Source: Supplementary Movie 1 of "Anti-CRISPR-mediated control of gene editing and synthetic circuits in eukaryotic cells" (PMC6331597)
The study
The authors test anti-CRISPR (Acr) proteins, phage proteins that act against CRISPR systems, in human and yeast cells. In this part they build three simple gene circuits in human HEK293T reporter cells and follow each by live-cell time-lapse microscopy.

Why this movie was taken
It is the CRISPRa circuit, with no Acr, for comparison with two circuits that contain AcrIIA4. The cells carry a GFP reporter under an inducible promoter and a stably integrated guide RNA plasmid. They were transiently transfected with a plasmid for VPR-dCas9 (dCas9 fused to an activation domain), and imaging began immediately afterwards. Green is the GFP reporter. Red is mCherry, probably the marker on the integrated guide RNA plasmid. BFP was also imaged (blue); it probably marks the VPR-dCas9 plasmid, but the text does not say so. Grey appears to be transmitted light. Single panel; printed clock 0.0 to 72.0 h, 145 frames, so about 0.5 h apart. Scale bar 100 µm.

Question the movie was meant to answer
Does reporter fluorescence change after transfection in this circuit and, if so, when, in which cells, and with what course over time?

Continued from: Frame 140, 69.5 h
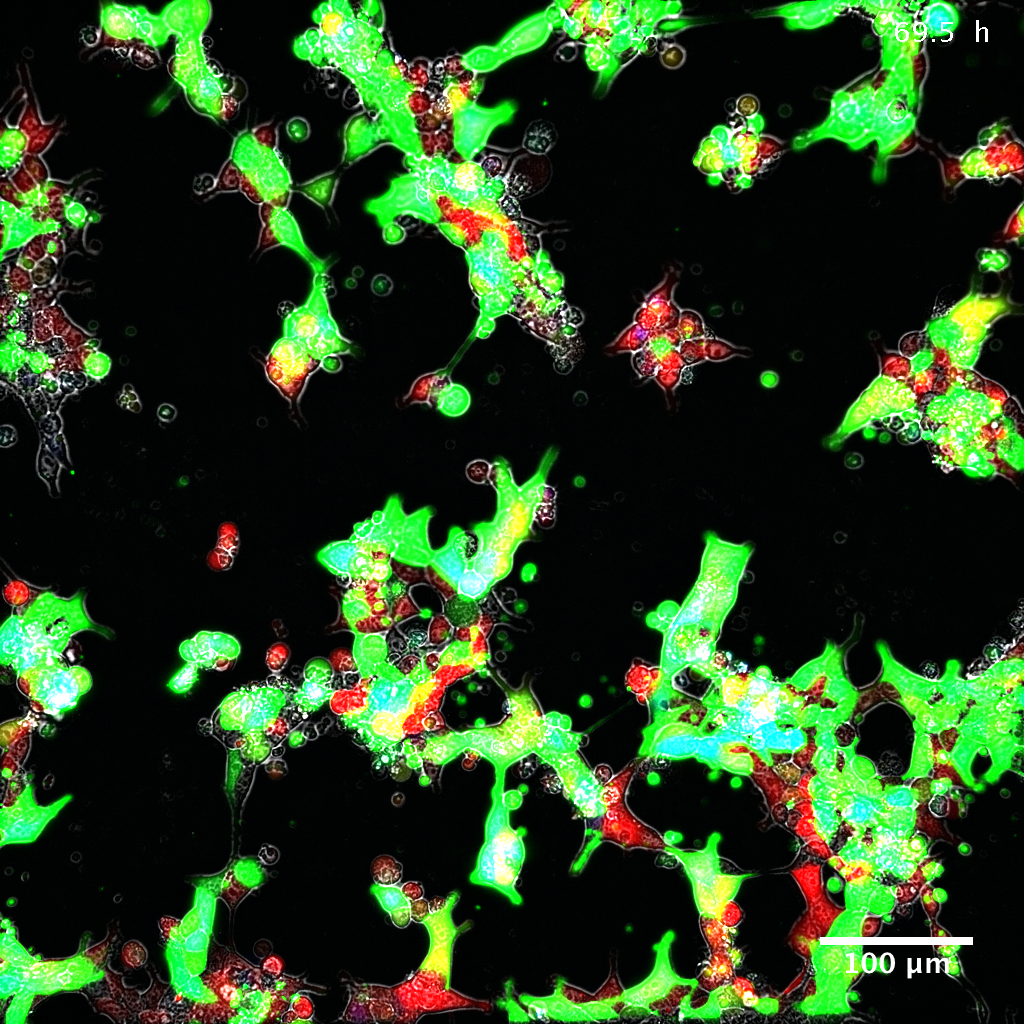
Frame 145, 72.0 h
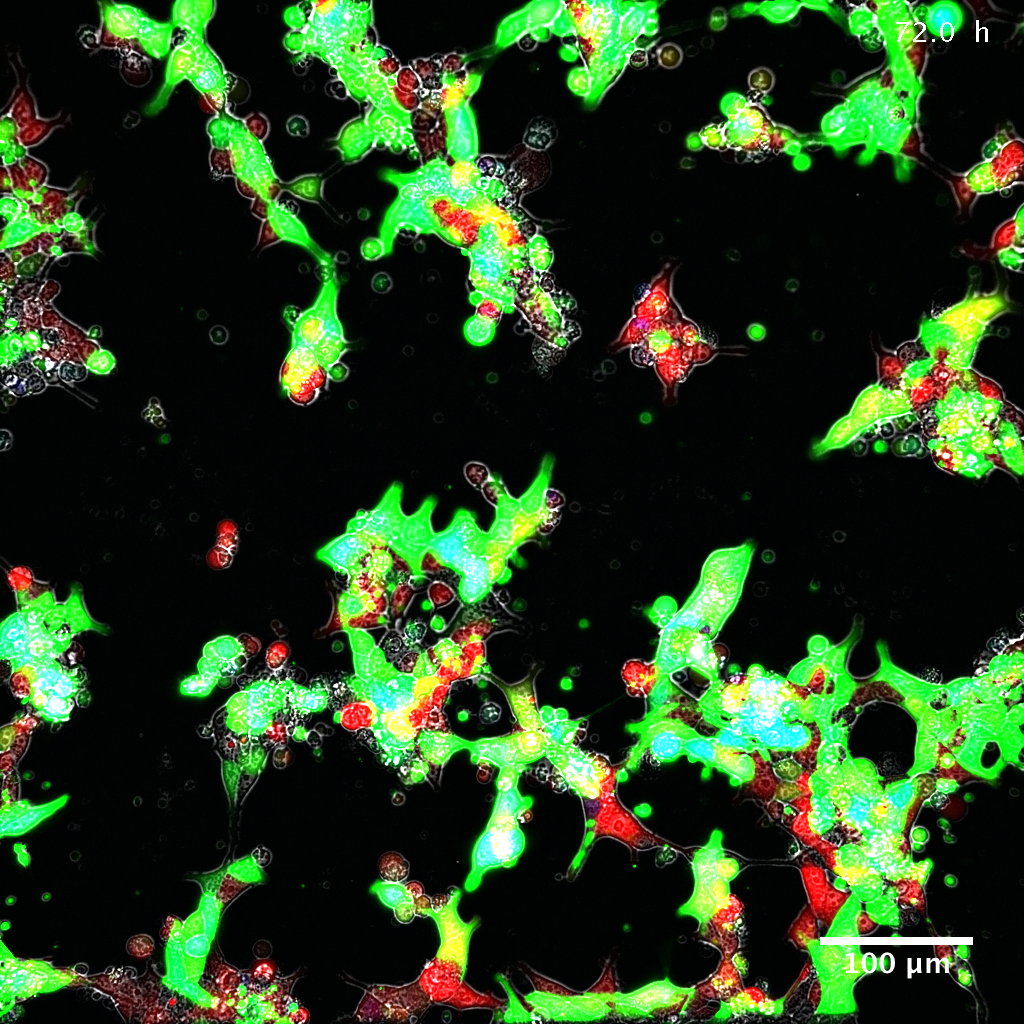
The circuit ends the movie still on. GFP stays at display saturation in most responders, and I see no clear new activation. Reporter appeared from 6.5-7 h, spread cell by cell and fastest between about 21 and 33 h, kept climbing more slowly to about 48 h, then held over roughly two thirds to three quarters of the cell area without a population-wide fall, though saturation would hide a modest decline. Sustained VPR-dCas9 drive and stable GFP could both maintain this plateau.

The remaining changes are mechanical. Below the upper-central cluster, a GFP sphere and its mCherry neighbour hang on a beaded thin process until 71 h, then are drawn up against the cluster by 71.5 h. Probably the mCherry cell's adhesions gave way under tension, and it still shows no obvious GFP. The star-shaped mCherry-rich island also remains mostly dark.

The lobed upper-right group does not re-spread. From 70 h it sheds separate round GFP bodies, and at 72 h it is still a knot of spheres held against the neighbouring GFP clump, which favours apoptotic fragmentation over reversible blebbing.

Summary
This circuit works as an on-switch: VPR-dCas9, expressed from the transfected plasmid, pairs with the guide RNA, binds the reporter promoter without cutting it and drives GFP transcription. At 0 h, cells carry variable mCherry but no detectable GFP or BFP. BFP, probably marking the activator plasmid, and the first faint GFP both appear at 6.5-7 h. This lag fits nuclear entry, synthesis of a large activator, and then GFP production and maturation. Responders switch on one by one, reaching roughly two dozen by 18 h and several dozen by 27 h. The field slides by about 320 µm during the first 48 h, so cells enter and leave, but among cells that stay in view GFP spreads from 12% of cell area at 18 h to 34% at 27 h, 51% at 33 h and 65% at 48 h. New activation is rare afterwards, and GFP remains high to 72 h, as expected from continued drive, stable protein or both. Meanwhile, cells multiply, link into networks, then contract into clumps. Blebs, fragments and loose round bodies accumulate late, so some GFP is lost through probable cell death without the circuit switching off.

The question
Yes, reporter fluorescence changes, and the movie answers this clearly for timing and partly for the rest. GFP is absent at 0 h, first visible at 6.5-7 h, rises fastest between about 21 and 33 h, climbs more slowly to about 48 h and is sustained to 72 h. It rises only in some cells, often within a few hours per cell, and by the end covers roughly two thirds to three quarters of the cell area. Several early responders showed BFP first, and BFP-positive areas turn progressively GFP-positive, from under a tenth at 12 h to about nine tenths at 48 h. Many mCherry-positive cells stay dark, including most of the branched island at 32 and 72 h. Display saturation hides the plateau's true course, and overlap obscures some cells. This movie alone cannot prove guide dependence or show AcrIIA4's effect. In the companion movie with constitutive Acr, BFP marks up to about a fifth of the cell area but GFP stays below 1% of it, as expected if AcrIIA4 blocks activation, although display settings could differ.

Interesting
First, some cells with both mCherry and BFP never show obvious GFP. One can be followed from the tip of the branched island, double-marked at about 16 h, through rounding and isolation at 47 h to renewed spreading at 60 h, still dark. Low activator dose, poor guide expression or a silenced reporter could explain this. I am confident in the observation, but not the cause. Sorting these cells, measuring guide, dCas9 and reporter DNA, and retransfecting them would help.

Second, GFP-bright cells round up and give way to equally bright pairs (41.5-42 h), suggesting division shares the on-state. I am fairly confident of division, but inherited GFP need not mean continued transcription. A nuclear marker with a destabilised GFP would separate these.

Third, the population contracts into clumps and sheds bodies by 72 h, in both GFP-bright and dark cells. One rounded cell loses GFP over 35-41 h while keeping mCherry, so dying cells may dim without leaking. Crowding, weak adhesion, transfection stress or VPR toxicity could contribute; the cause is uncertain. Mock and VPR-free transfections, with a caspase reporter and stronger adhesive coating, would distinguish these.

